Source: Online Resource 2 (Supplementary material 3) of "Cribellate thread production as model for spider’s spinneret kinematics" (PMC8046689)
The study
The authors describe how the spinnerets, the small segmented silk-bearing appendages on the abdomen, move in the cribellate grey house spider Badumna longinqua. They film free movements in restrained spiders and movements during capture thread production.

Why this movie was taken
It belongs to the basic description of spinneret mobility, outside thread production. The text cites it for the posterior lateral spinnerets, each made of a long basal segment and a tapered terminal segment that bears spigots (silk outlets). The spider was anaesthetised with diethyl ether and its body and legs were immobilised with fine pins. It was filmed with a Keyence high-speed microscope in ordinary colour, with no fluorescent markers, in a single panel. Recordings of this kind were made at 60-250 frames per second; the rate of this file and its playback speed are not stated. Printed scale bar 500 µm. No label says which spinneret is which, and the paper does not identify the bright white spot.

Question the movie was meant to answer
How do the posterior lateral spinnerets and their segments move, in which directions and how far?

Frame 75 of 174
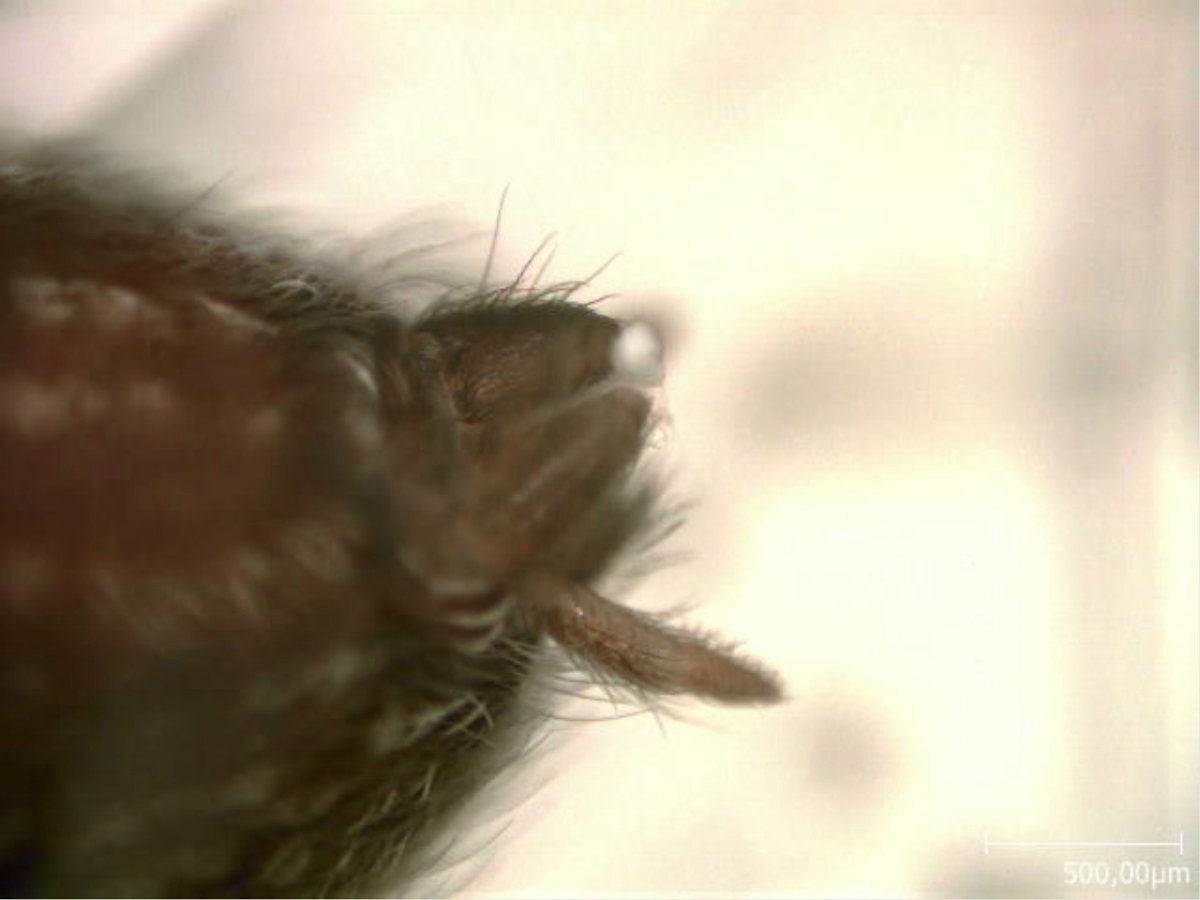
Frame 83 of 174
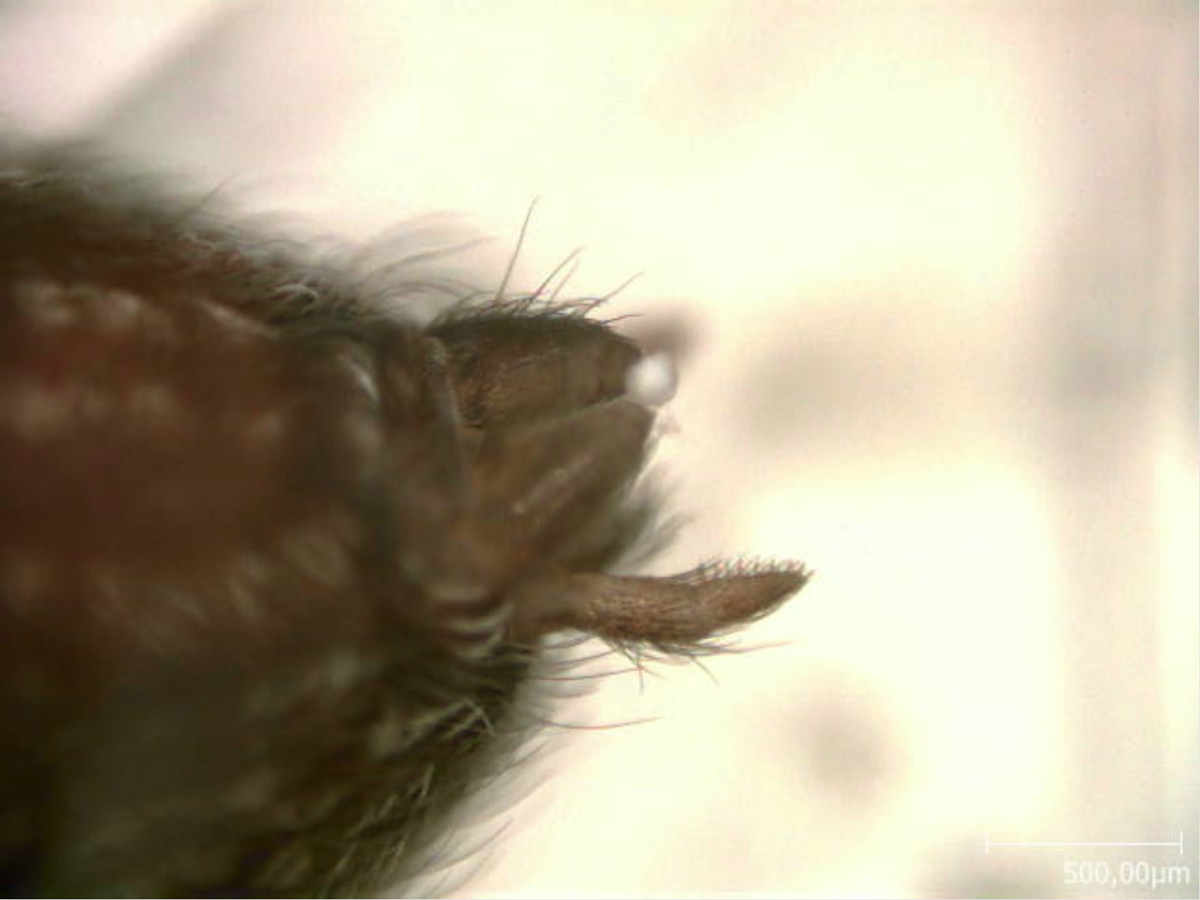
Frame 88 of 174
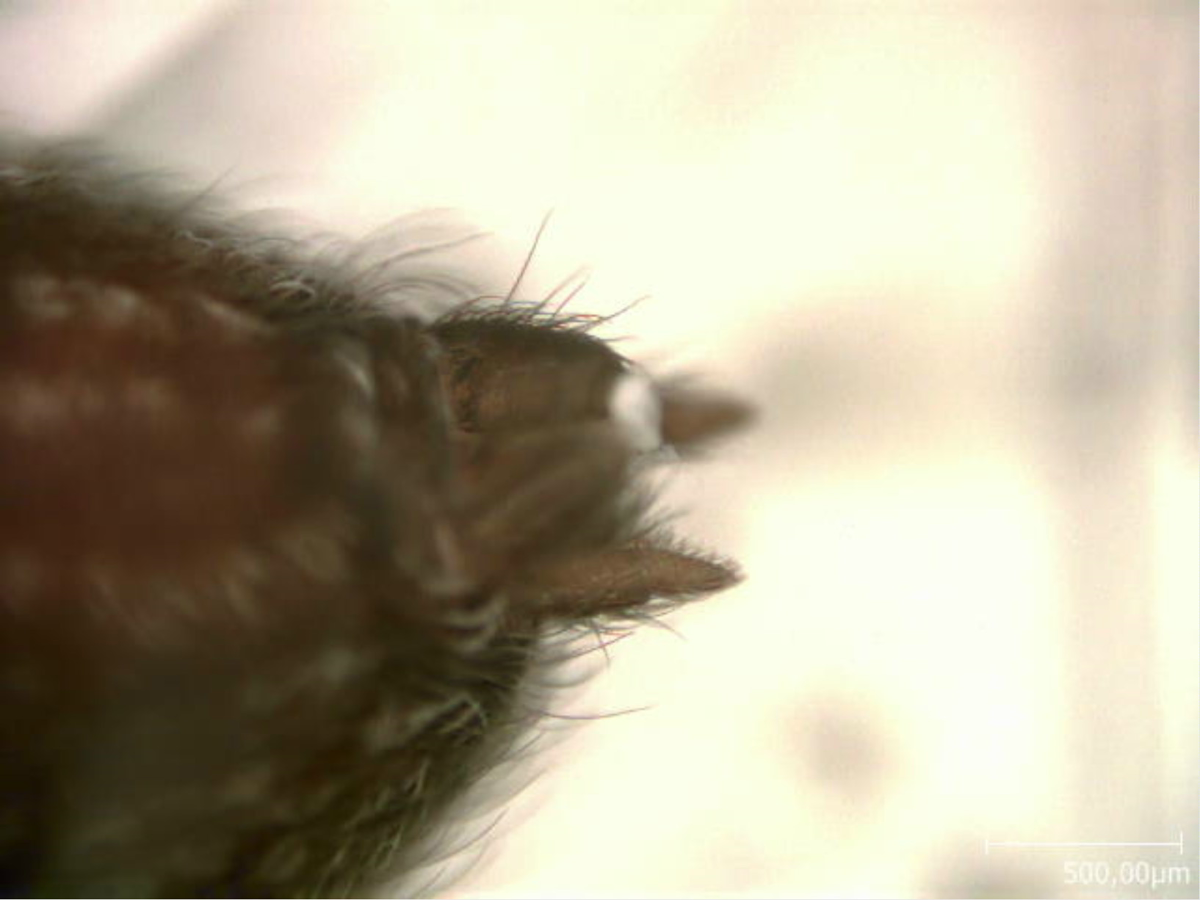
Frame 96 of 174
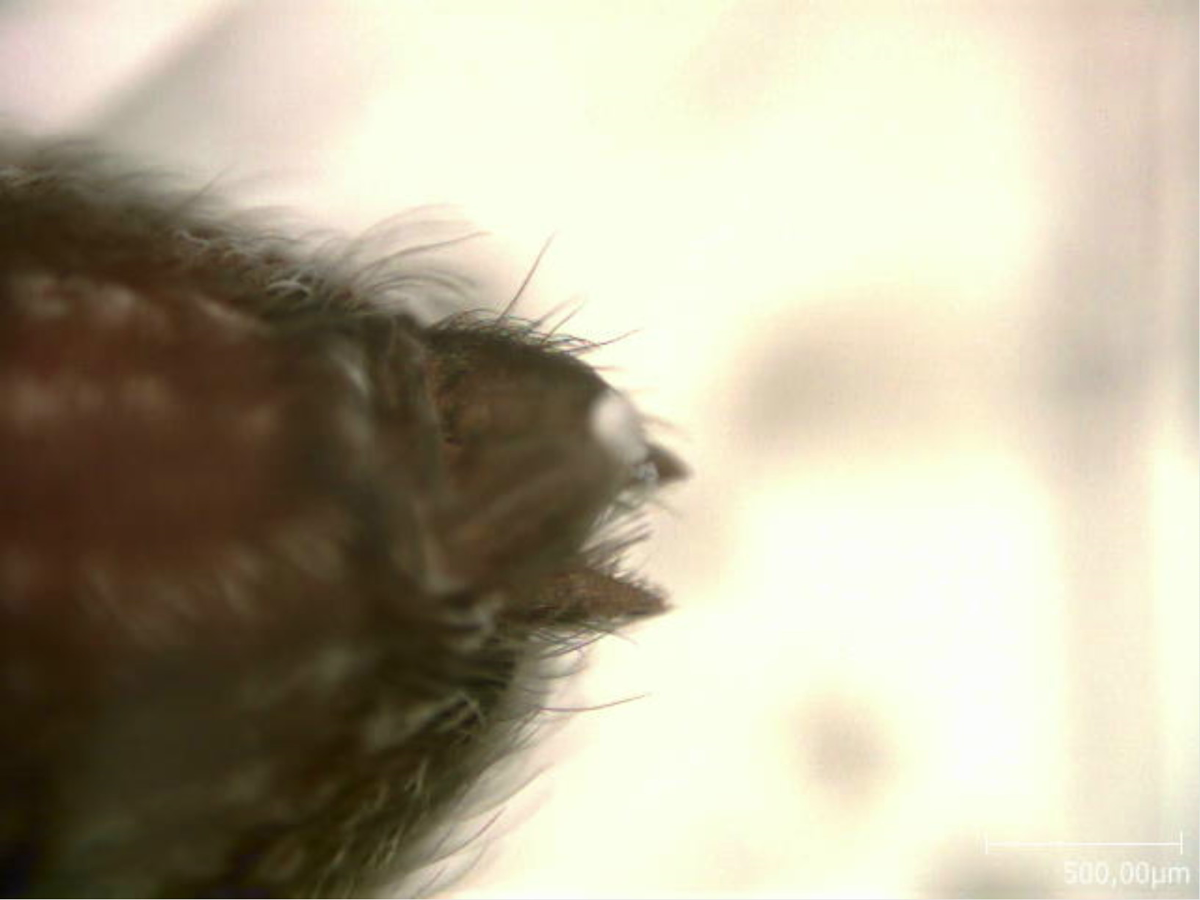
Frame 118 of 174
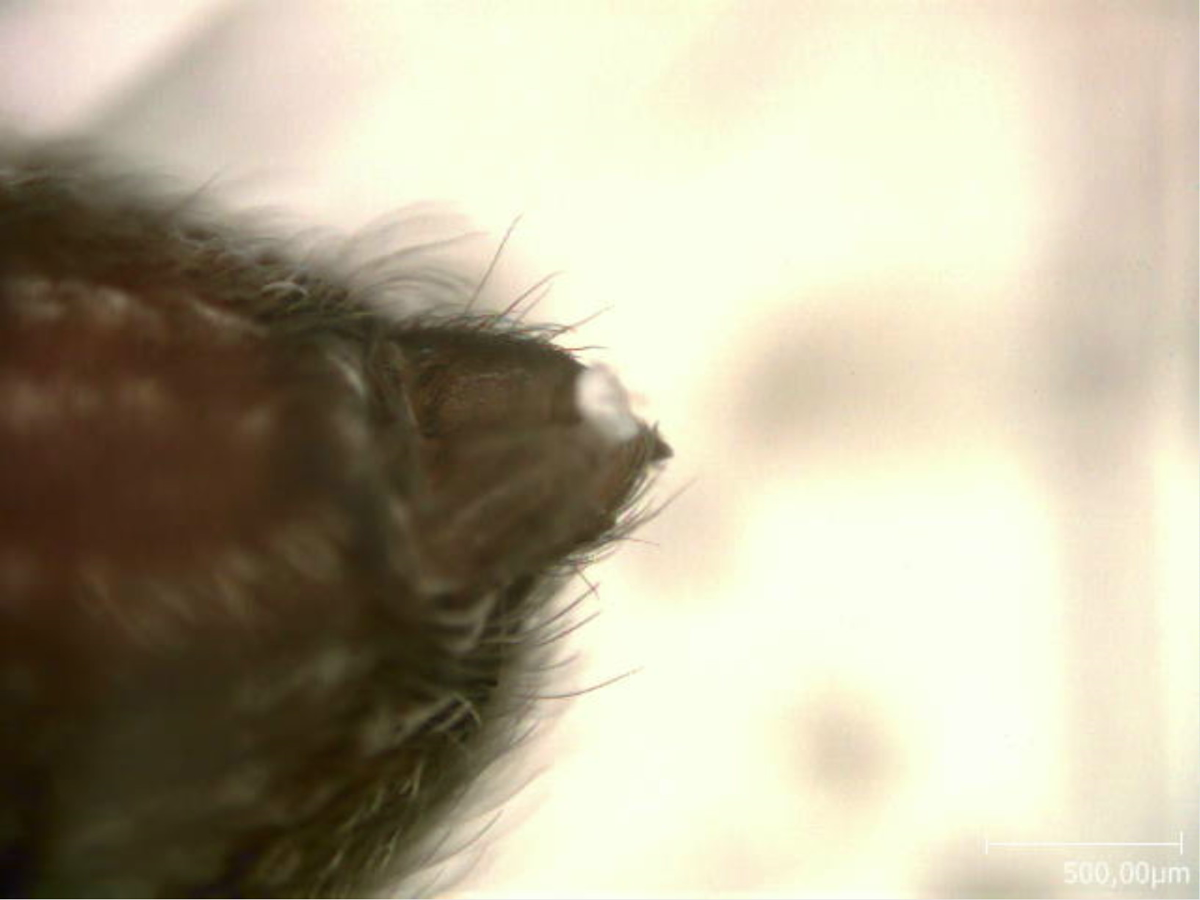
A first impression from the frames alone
Recurrent crossed pattern: near spinneret abducts strongly while the far one withdraws, and the far one re-extends when the near one swings back. Seen: the near spinneret is strongly abducted at 75-80 and again at 157, and both times the far one is reduced to a blurred remnant behind the blunt spinneret. At 83-85 and 158 the near one returns inward and the far one reappears. Inference: left and right motor output may be coupled in opposite phase, rather than only independent. This could serve fibre handling, or be struggling or ether recovery. Not every stroke fits: at 33 and 71 the near one is abducted while the far one stays largely visible, so coupling may be limited to the largest excursions. A whole-group roll of the spinneret field in depth could also produce it.

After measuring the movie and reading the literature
A hidden spinneret does not prove opposite movement
When the near silk-bearing appendage of this spider swings far outward, the far one does drop out of view, but in one of the two episodes it more likely swung outward too and was hidden, so the movie does not show left and right working in opposite phase.

The first reader saw the near posterior lateral spinneret (PLS) swing far out twice while the far one almost disappeared, and suggested opposite-phase control of left and right. What cannot be tested comes first: one camera view cannot give the far PLS's depth, and no correlation of the two tips, of either sign, passed its time-shift null.

The disappearance is real in 2 of 2 strongest near abductions. Far silhouette area falls from 434 px at frame 74 to zero at 78-82 and returns to 924 by 85; at 157 it dips to 177 and recovers to 1209 one frame later.

Disappearing is not the same as withdrawing. In this oblique view abduction moves the near PLS down the image and should move the far one up, behind the blunt spinneret with the white spot. At 75-82 that is what the pixels suggest: the far tip climbs and shortens over 68-74, its last remnant sits above the spot, and it reappears there at 83. The blunt spinneret moves less than one pixel at the moment of loss. I infer, at about 65%, that both PLS opened together. This covers 1 of the 3 far-PLS losses found.

The others do not fit. At 157 the remnant is low and blurred. At 45-46 the far PLS nearly vanishes while the near one holds still. A 45 px near stroke at 33 leaves the far tip's height unchanged. At 89-92 and 140-150 the near PLS is out while the far one is low, against a strict mirror. Near height against far reach gives rho -0.66, in the first reader's direction, but it mixes foreshortening with retraction and was not shift-tested. Loose coupling or independence is the safest summary.

In nine hand-picked frames of the ventral movie the two PLS open and close together (rho 0.87), though between frames 25 and 31 one side closes alone. The spinning movie was viewed by eye in 36 frames and not measured.

The paper says spinnerets can move independently and that pairs are synchronous in B. longinqua during spinning, unlike Kukulcania. Asynchronous posterior spinnerets are reported for Kukulcania, and alternating movements are called usual in terrestrial spiders' attachment-disc spinning. Alternation would thus not be a new kind of behaviour.

Verdict: real disappearance, unsupported interpretation. Opposite-phase coupling stands at about 7%. The useful part is a caution about lateral views; two-view recording of strong abductions would decide.

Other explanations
1. Opposite-phase left/right output. For: 2 of 2 strongest near abductions coincide with far loss; near y against far x rho -0.66 (not shift-tested); near out with far low at 89-92 and 140-150. Against: far loss at 75-82 goes up, not medially; 45-46 and 33 break the pairing; tip-y correlation inside the null; ventral offsets co-vary. About 7%.

2. Far PLS telescopes or folds (inversion of segments is described in the paper). For: both PLS are short at 96-104. Against at 75-82: the tip rises and tilts before loss. About 20% for 75-82; at least as likely as any other account for 45-46 and 157.

3. Whole-group roll in depth. For: ALS patch drifts 2.6 px up at frame 76 and about 7 px by 83 (full-resolution). Against: under 1 px at 74-75, when the far PLS is already lost; abdomen at most 2.5 px through 83. A roll about an axis that leaves the patch in place was not tested. About 5% as sole cause.

4. Independent movement during ether recovery. For: counter-examples, no correlation beyond the null, the paper's "independently". Compatible with the preferred account, which concerns only where the far PLS went at 75-82; likely for 45-46 and 157.

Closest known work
Nearest: PMC8046689 (opened; source). Same species and movie; reports independent movement in general and synchronous pairs during spinning. Left as new: only that one far-PLS loss in its lateral movie is probably mirror abduction hidden from view, a note on reading the movie rather than new biology.

PMC6872738 (opened at matching passages): Kukulcania hibernalis posterior spinnerets move asynchronously relative to each other at 1.1 Hz during thread production. Same: left-right asynchrony of posterior spinnerets. Differs: other species, rhythmic, during spinning.

PMC10700320 (opened): Argyroneta moves its spinnerets symmetrically, contrasted with the alternating movements "usually found in terrestrial spiders". Same: alternation is a known mode. Differs: attachment discs, tracked anterior spinnerets.

PMC11286164 (searched for synchrony terms, no match).

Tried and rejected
Frozen frames as the cause: none. White-spot centroid failed in most frames; replaced by patch registration. All-frame tip-y correlation had nominal p about 0.02 but is well inside the circular-shift null, and crossed (frames 1-23) and single-tip frames are excluded. Near y against far x (rho -0.66) was not shift-tested and mixes foreshortening with retraction, for example the shortening of both PLS at 88-104, so it counts neither as proof nor as nothing. Edge blur as a depth gauge: indicative only, because focus changes at 1-18 and from about 150, and the planned near-PLS focus control was not run. Ventral offsets were hand-read from frames chosen for visibility, with the white spot as a rough midline although it moves; its p value should not be used.

